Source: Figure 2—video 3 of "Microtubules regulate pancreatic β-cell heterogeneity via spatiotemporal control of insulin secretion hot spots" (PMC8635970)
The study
The authors use whole mouse islets attached to vascular extracellular matrix, alter microtubules with drugs, and examine when and where single β-cells release insulin after glucose.

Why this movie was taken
It is one of three matching movies (control, nocodazole, taxol). Here islets were pretreated with taxol (5 µM, 2 h), a microtubule-stabilising drug. Left panel: low glucose (2.8 mM); right panel: high glucose (20 mM). The dye FluoZin-3, added to the bath with the glucose, cannot enter cells and fluoresces on binding zinc, which is packed with insulin in granules; a brief bright flash marks one secretion event. TIRF imaging of the islet's attached side, shown in greyscale; β-cell nuclei (H2B-mApple) and cell outlines are not shown. Each frame is a five-frame projection in time, 325 ms per slice, over about 8.5 min (printed clock 00:00 to 08:39). Recording began within 2 min of adding glucose. Scale bar 10 µm. Whether the movie is background-subtracted is not stated.

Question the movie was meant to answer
In taxol-treated islets, how much secretion is seen in low and in high glucose, and where and when does it occur?

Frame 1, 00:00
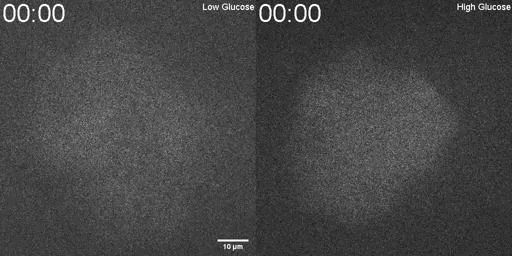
These are two mouse islets, each attached by its underside to vascular matrix, so the β-cell membranes in view are those that would face a capillary in the pancreas. β-cells store insulin crystallised with zinc in dense-core granules. When glucose rises, its metabolism raises ATP, which closes K-ATP channels; the membrane depolarises, calcium enters, and docked granules fuse. Zinc then escapes with insulin and lights up extracellular FluoZin-3 as a brief local flash.

Microtubules carry granules through the cell, but earlier β-cell work suggests that their dense network also withdraws granules from the membrane, and that glucose partly destabilises it. Taxol should block that remodelling, so the test is whether glucose can still drive secretion, and from which cells, when microtubules are held stable.

At the start neither islet shows a discrete flash, so no fusion is detectable at the attached surface in either glucose condition. Each islet appears only as a diffuse, grainy haze, sharper-edged in high glucose; this is probably background from dye or cell autofluorescence and is not evidence of release. Glucose was added up to 2 min earlier, so the high-glucose cells may already be responding metabolically, and any earlier secretion was missed.

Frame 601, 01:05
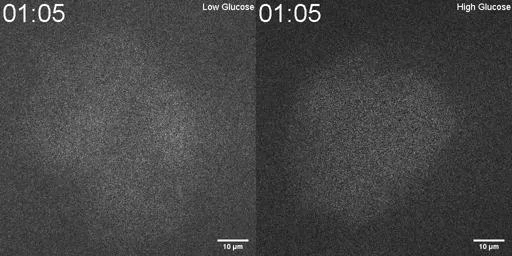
The high-glucose islet is already secreting. One β-cell at its edge releases zinc within the first second, again at 00:13, faintly at 00:37, and at 01:01; these FluoZin-3 flashes lie within about 5 µm of each other, so one cell, and perhaps one release site, is firing repeatedly. At 00:58 a second β-cell near the middle, about 25 µm away, gives the brightest flash, with a core about 6 µm across and a wide halo, which suggests a large zinc load, probably from several granules. Each flash is gone about a second later, as expected if the zinc diffuses away.

Stabilised microtubules therefore do not stop fusion. The early timing, roughly one to three minutes after glucose, fits granules already docked at the membrane, which need no microtubule transport. In this study's calcium recordings of control islets, oscillations begin about 1.5 to 2.4 minutes after 20 mM glucose, so these releases could be the leading edge of the triggered response or spontaneous fusion just before it.

The low-glucose islet shows no flash, as expected if K-ATP channels stay largely open. Its haze flickers as a whole, without a local source.

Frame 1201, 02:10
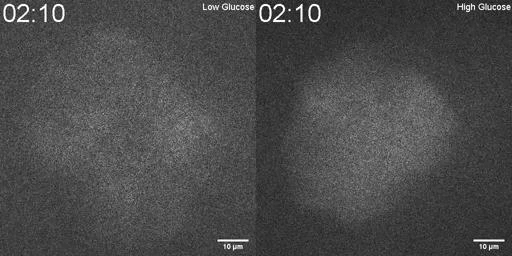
Two β-cells in the low-glucose islet secrete. At 01:13 a modest FluoZin-3 flash about 5 µm wide appears toward one side, within the patch of brighter haze. At 01:26 a brighter one appears near the islet's edge, with a core about 5 µm wide and a soft halo beyond 10 µm. They lie about 36 µm apart, so they come from different cells. Each is absent about a second before and after, as expected if zinc leaves a fused granule, binds dye and diffuses away. One granule or several fusing together could produce either flash.

The trigger is probably a spontaneous local calcium rise or a rare calcium-independent fusion, since 2.8 mM glucose should leave most K-ATP channels open. Without the control, neither event can be attributed to taxol.

The high-glucose islet falls silent after its burst of the first minute, although glucose has now been present for about two to four minutes, when the first phase should be building. The readily docked granules may have been spent without being replaced, or calcium entry may be weak; nothing here separates these. Its haze rises and falls across the whole islet, which is not evidence of release.

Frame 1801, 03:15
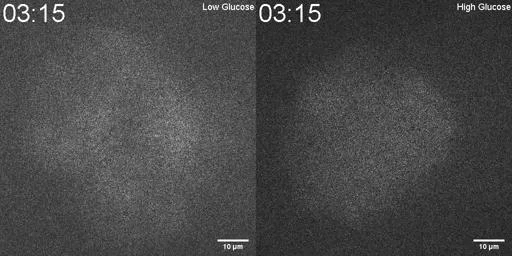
One β-cell at the edge of the low-glucose islet secretes at 02:29: a compact FluoZin-3 flash about 3 µm wide appears and is gone within about a second, consistent with one granule or a few emptying zinc that quickly diffuses away. It lies on the opposite side of the islet from the 01:26 release, so scattered cells, rather than one overactive cell, are fusing granules at 2.8 mM glucose. None of these sites has yet repeated.

The high-glucose islet releases nothing detectable, although it has now had glucose for roughly three to five minutes, when first-phase secretion is usually under way in other islet work. Since it did fire in the first minute, its fusion machinery works and a simple metabolic lag is a poor explanation. Stabilised microtubules may be withdrawing granules before they dock, but weak calcium entry or release on unseen membrane would look the same.

The haze in each islet fluctuates as a whole, while the broad brighter area in low glucose persists. Neither behaves like a local burst of zinc.

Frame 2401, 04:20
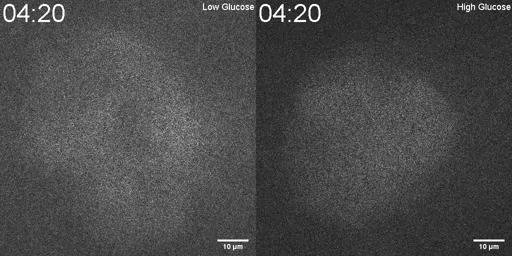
Both islets secrete. In low glucose a β-cell at the islet's edge glows faintly at 03:41 and then releases a bright burst of zinc at the same place at 03:42, its FluoZin-3 core about 6 µm wide, so two fusions, or a small then a large release, come from one site within two seconds. The 02:29 release was only about 7 µm away, so this may be the same cell. At 04:08 a compact flash about 3 µm wide appears at another edge, about 50 µm off, from a different cell.

In high glucose a flash at 03:42 comes from the same edge cell that fired repeatedly in the first minute, about 4 µm wide with a softer halo. Activity there is still confined to a few responsive cells rather than spread across the islet, although glucose has been present for four to six minutes. Repeated use of one place resembles the secretion hot spots described in β-cells. The two islets are separate recordings, so their shared time means nothing.

The low-glucose islet also brightens at 03:26 over many cell widths with no core. Signal outside it rises too, so this is a background fluctuation rather than fusion.

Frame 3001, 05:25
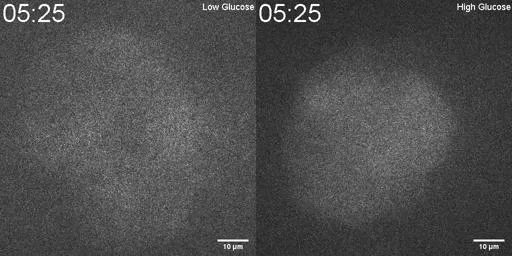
Neither islet shows detectable secretion at its attached surface over this minute: no compact FluoZin-3 flash appears at moments about a second apart, though a very short or dim fusion could still be missed. The releases at the islet edges at 03:42 and 04:08 are not followed by further firing, so secretion comes as isolated events or short bursts separated by quiet.

The low-glucose islet brightens for a moment at 04:30 and again near 04:43, over the whole islet and outside it together, and the brightest area is the patch that was already brightest. This is a shared background fluctuation, not zinc spreading from deeper β-cells. The high-glucose islet brightens as a whole at 05:25. A faint patch near its edge stands out then, but it is diffuse and fades with the rest, so it does not resemble a granule's zinc release.

With glucose present for about five to seven minutes, the response should be well under way. The high-glucose cells have already shown that they can fuse granules, so their quiet fits a poor supply of releasable granules, probably because stabilised microtubules keep them from the membrane, but a lapse in calcium entry is not excluded.

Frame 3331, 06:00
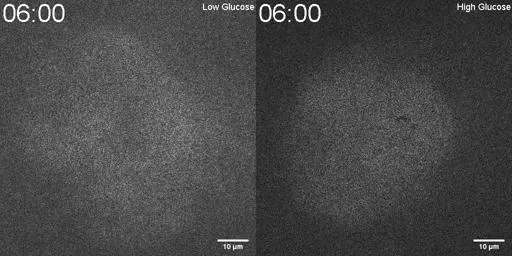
A β-cell near the middle of the high-glucose islet secretes at 05:29: a compact FluoZin-3 flash about 4 µm wide appears and is gone within about a second. It lies about 12 µm from the bright release of 00:58, so a neighbouring cell, or another part of the same one, is responsible. High-glucose release therefore continues six to eight minutes after glucose, but as single events. The low-glucose islet is silent.

The high-glucose haze rises and falls as a whole around this event, and its faint edge patch follows it, as expected of a background fluctuation rather than local zinc.

At 05:58 a thin dark arc a few micrometres long appears within the high-glucose islet; it is lost a second later and returns at 06:00. Released zinc should brighten the dye, so this is not fusion. The arc lies in the part of the islet where the haze was already brightest. A cell edge shifting against the matrix could make it, but so could an imaging effect in which very bright pixels clip, if these projections display variation between frames rather than brightness itself.

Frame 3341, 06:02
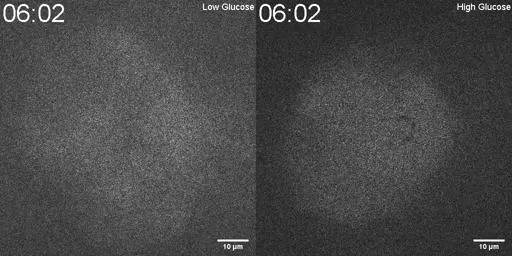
Neither islet secretes over these two seconds: no compact FluoZin-3 flash appears, and both show only their usual diffuse flicker.

The dark arc in the high-glucose islet is lost in the grain at 06:01, then returns at 06:02 at nearly the same site, fainter and looser, a few micrometres across. Its return in the same place makes pure noise unlikely, so something local is changing at this cell surface or in the light reaching the camera from it. No release was seen beside it in the seconds before, so it is not readily explained as the negative trace of a nearby flash. A small membrane movement is possible, as is clipping of the brightest pixels in a region where the haze is already strongest; the on-and-off flicker fits a signal hovering at a threshold. Neither would report insulin release.

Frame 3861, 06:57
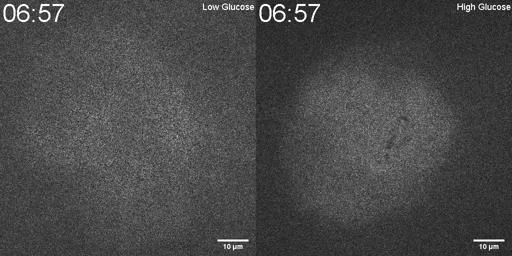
The low-glucose islet now secretes strongly from several β-cells. At 06:24 and again at 06:48 very bright FluoZin-3 flashes with cores 6-7 µm wide and halos near 13 µm appear at sites about 34 µm apart, so different cells release large zinc loads, probably several granules at once. At 06:54 a small flash about 3 µm wide follows near the same side as the second, with a dim glow beside it a second later. Between 06:49 and 06:52 a faint glow lingers where the 04:08 release occurred, perhaps weak repeated fusion there. Such large events at 2.8 mM glucose are probably spontaneous, since K-ATP channels should be mostly open.

The high-glucose islet gives only one faint point flash, at 06:12, about 5 µm from the bright release of 00:58.

Its dark marks come and go, nearly absent at 06:25 and 06:40, clear at 06:34 and largest at 06:55 as a cluster roughly 15 µm long, about one β-cell. So rapid a flicker at a fixed place is hard to reconcile with a cell edge slowly shifting. It fits better a bright region hovering near the camera's limit, which would look dark if the projections show variation between frames; that remains a guess.

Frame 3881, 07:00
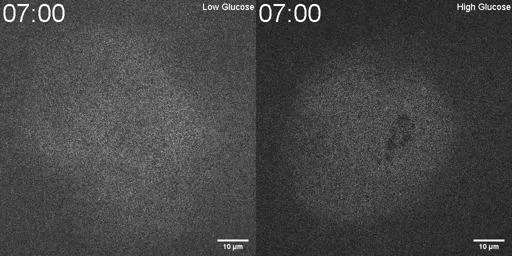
A β-cell in the low-glucose islet probably releases zinc at 06:58: a soft local FluoZin-3 glow about 8 µm across, away from the usual bright patch, stands out in one moment and is gone a second later. Its weak core suggests fusion slightly farther from the matrix, or zinc caught late in its spread, so it is less certain than the compact flashes. The broad brightening at 06:59 is the usual flicker of the whole field. The high-glucose β-cells release nothing over these three seconds.

The dark marks in the high-glucose islet deepen into a branched cluster at 06:58, nearly vanish at 06:59, then return at 07:00 as a broader, softer patch at the same site, roughly one β-cell long. A membrane would have to lift and settle within a second, over the same outline, to do this. A change in the light reaching the camera, with bright pixels passing in and out of clipping, or small shifts in focus, are simpler explanations. None of these requires fusion, and released zinc should brighten FluoZin-3.

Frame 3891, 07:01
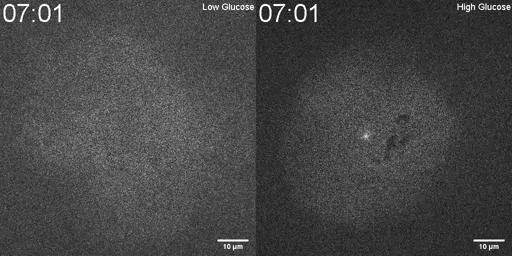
A β-cell near the middle of the high-glucose islet secretes: a compact FluoZin-3 flash about 2 µm across appears where nothing stood out at 07:00. This onset within about a second and the bright point core fit zinc leaving one fused granule, though its decay has yet to be seen. It lies within about 4 µm of the very bright release of 00:58, and about as close to the faint one of 06:12, so the same cell has probably fired repeatedly over six minutes. It is far tighter than the 00:58 flash, perhaps because less zinc was released or it was caught earlier in its spread.

With glucose present for roughly seven to nine minutes, stabilised microtubules do not prevent fusion here, but release stays sparse and returns to a few places. Glucose-triggered calcium entry is the probable cause, although spontaneous fusion, as in low glucose, would look the same.

The dark marks, roughly 8 µm or more away, have broken into separate arcs. Nothing shows that the flash and the marks are linked. The low-glucose β-cells are silent at this moment.

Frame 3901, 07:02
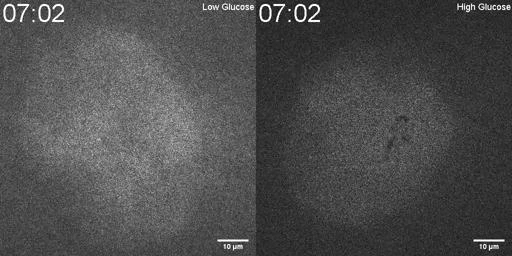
The high-glucose β-cell's release is over within about a second: the FluoZin-3 flash seen at 07:01 is already gone early in 07:02, with no lasting spot or spreading halo at its site. Appearing and clearing this quickly supports one granule emptying a small zinc load that diffused away and fell below the background. This cell's place fired before, at 00:58, but the releases are minutes apart, so the site is reused without sustained firing. Glucose-triggered and spontaneous fusion still cannot be told apart.

The disturbed patch to one side of it darkens into a joined cluster as the flash vanishes, then thins to faint arcs within the same second. That matches its earlier flicker, so it is no evidence that the patch responds to the fusion.

The low-glucose islet brightens broadly, as does the area outside it. A tiny speck within it barely exceeds the grain, so no secretion is resolved there.

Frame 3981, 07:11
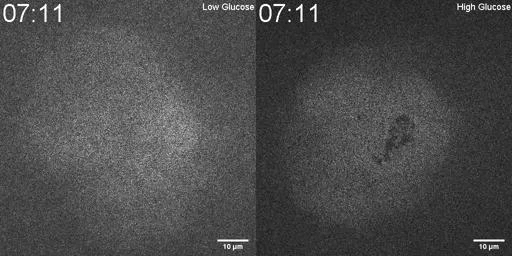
The low-glucose islet secretes from two different β-cells within about five seconds. At 07:03 a FluoZin-3 flash with a core about 7 µm wide and a wide halo appears inside the islet; it is still present at 07:04, its centre about 3 µm away, and is gone by 07:05. It thus outlasts most flashes here, either because several granules fuse in succession or because a large zinc load clears slowly. At 07:08 a tighter one, about 3 µm across, appears near the islet edge and is gone by 07:09. The sites lie about 35 µm apart, more than two cell widths.

After these releases the haze on one side of the low-glucose islet stays brighter, with a broad glow at 07:09-07:11 near the 06:54 site. It lacks a distinct core, but this local rise exceeds the change elsewhere in the islet, so zinc lingering under active cells is a plausible cause.

With stabilised microtubules, a cluster of β-cells is therefore releasing in 2.8 mM glucose, probably spontaneously. The high-glucose islet shows no new flash. Its dark cluster flickers, nearly absent at 07:04 and clear again by 07:11, without evidence of fusion.

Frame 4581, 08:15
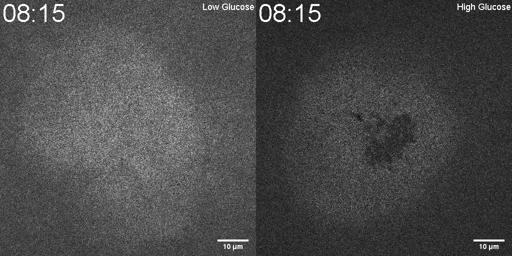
The low-glucose islet reaches its strongest secretion. At 07:17 a β-cell releases zinc at the same place as at 07:03, the flash again about 5 µm wide. At 07:22 two sites about 19 µm apart flash together, the brighter one with a core near 8 µm, about 8 µm from the 07:17 site. Neighbouring cells may be firing on a shared depolarisation through gap junctions, but no calcium signal is shown. A broad glow follows nearby at 07:48. Several granules probably fuse at once in such large flashes, and the haze around them stays raised before easing.

At 07:24-07:26 a dark speck 2-3 µm wide sits exactly where the brightest 07:22 flash was. Darkness following extreme brightness favours clipped bright pixels over loss of signal.

In high glucose one small, dim flash appears at 07:26, away from earlier sites. The dark patch nearly fades at 07:22, returns, and by 07:54 fills an area roughly 15 µm across, with a separate small mark beside it; it flickers but grows. If it too is clipped brightness, dye or zinc signal is building up in that cell, perhaps a leaky or dying one. That is a guess, and it does not report insulin release.

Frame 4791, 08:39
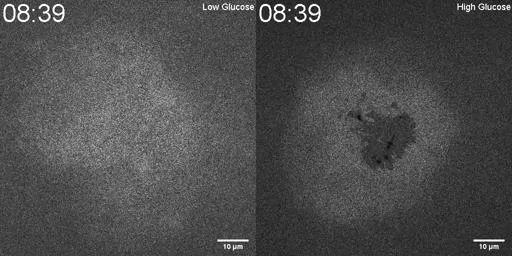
A β-cell at the far edge of the high-glucose islet secretes at 08:36: a small FluoZin-3 flash appears just beyond the haze and is gone within about a second. It is far from every earlier high-glucose site, so another cell can still fuse a granule nine to eleven minutes after glucose. The low-glucose islet shows no compact flash; its activity has subsided after the 07:22 pair.

In high glucose the dark patch becomes a sharply bounded, scalloped area about 17 by 20 µm, one or two β-cell footprints, joining the small mark beside it. It shrinks at 08:20 and 08:31 as the islet haze brightens, and by 08:34-08:39 is fuller, with a few darker foci inside. A cell pressing on the matrix and excluding dye could look like this, but such flicker within seconds argues against it. A dye-filled, leaky cell saturating the camera, and so showing no variation between frames, is the likelier guess.

Over the whole recording, at about one look per second, thirteen clear flashes resolved in low glucose and nine in high glucose. Release is thus possible with stabilised microtubules, but no glucose-driven increase was seen, and only the control could attribute this to taxol.

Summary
Β-cells store insulin with zinc in granules. Glucose metabolism normally closes K-ATP channels, calcium enters and granules fuse; FluoZin-3 then reports the escaping zinc as a brief flash. Earlier work suggests that microtubules both deliver granules and withdraw them from the membrane, and that glucose loosens this network, which taxol should oppose; taxol inhibited glucose-stimulated secretion in earlier studies [PMC9305484].

In this movie, release at the attached surface was sparse but present throughout. The high-glucose islet fired early: one edge cell at 00:00, 00:13 and 01:01, and a central cell brightly at 00:58. It then gave only isolated flashes (03:42, 05:29, 07:01, 07:26, 08:36). The low-glucose islet released from scattered cells at 01:13, 01:26, 02:29, 03:42 and 04:08, then in a stronger run from 06:24 to 07:22. Nearly all flashes faded within about a second, as expected for zinc diffusing away from one or a few fused granules.

From 05:58 the high-glucose islet also developed a flickering dark patch, which by 08:39 was a lobed area about 17 by 20 µm. It does not mark a release event.

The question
Largely answered for these two islets. I resolved thirteen clear secretion events in low glucose (01:13, 01:26, 02:29, 03:42, 04:08, 06:24, 06:48, 06:54, 07:03, 07:08, 07:17, and two at 07:22), with weaker ones at 03:41 and 06:58. High glucose gave nine (00:00, 00:13, 00:58, 01:01, 03:42, 05:29, 07:01, 07:26, 08:36), with faint ones at 00:37 and 06:12. Some places were reused: the high-glucose edge site four times, its centre at 00:58 and 07:01, and one low-glucose site at 07:03 and 07:17. After the first minute high glucose produced no sustained first phase and no visible increase over 2.8 mM.

In the matching control movie the same flash criterion gave about 100 detections in high glucose, most in the first four minutes, and 16 in low glucose. Taxol-treated cells thus released roughly a tenth as often in high glucose and about as often in low glucose. This supports stabilised microtubules limiting glucose-driven release, but does not show the mechanism: calcium was not recorded here, each condition is one islet, the first two minutes of glucose may be missing, and flashes between sampled moments (about one per second) are uncounted.

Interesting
1. The dark lobed patch in high glucose flickers, starts where the haze is brightest, and grows. A dark speck also appears in low glucose at 07:24, exactly where the brightest flash had been at 07:22, and similar patches form in the control movie in low glucose and in the nocodazole movie in high glucose. It is therefore not specific to taxol or to one glucose level. The likeliest guess is a dye-filled, leaky cell or strong zinc signal saturating the camera in projections that show variation between frames; a cell pressing on the matrix is less likely. The raw unprojected frames and a viability dye would settle this.

2. Low-glucose β-cells release in a late cluster (06:24 to 07:22), including two sites about 19 µm apart together at 07:22. Spontaneous depolarisation spreading through gap junctions, or light stress, could cause it. Calcium imaging alongside FluoZin-3, with diazoxide to hold K-ATP channels open, would test whether depolarisation is needed.

3. Flash cores range from about 2 µm (07:01) to 7-8 µm (07:03, 07:22), even at nearly the same site (00:58 and 07:01). This could reflect granule number, distance from the matrix or time since fusion. I am confident of the difference, unsure why. Faster imaging with a granule-membrane marker would test it.

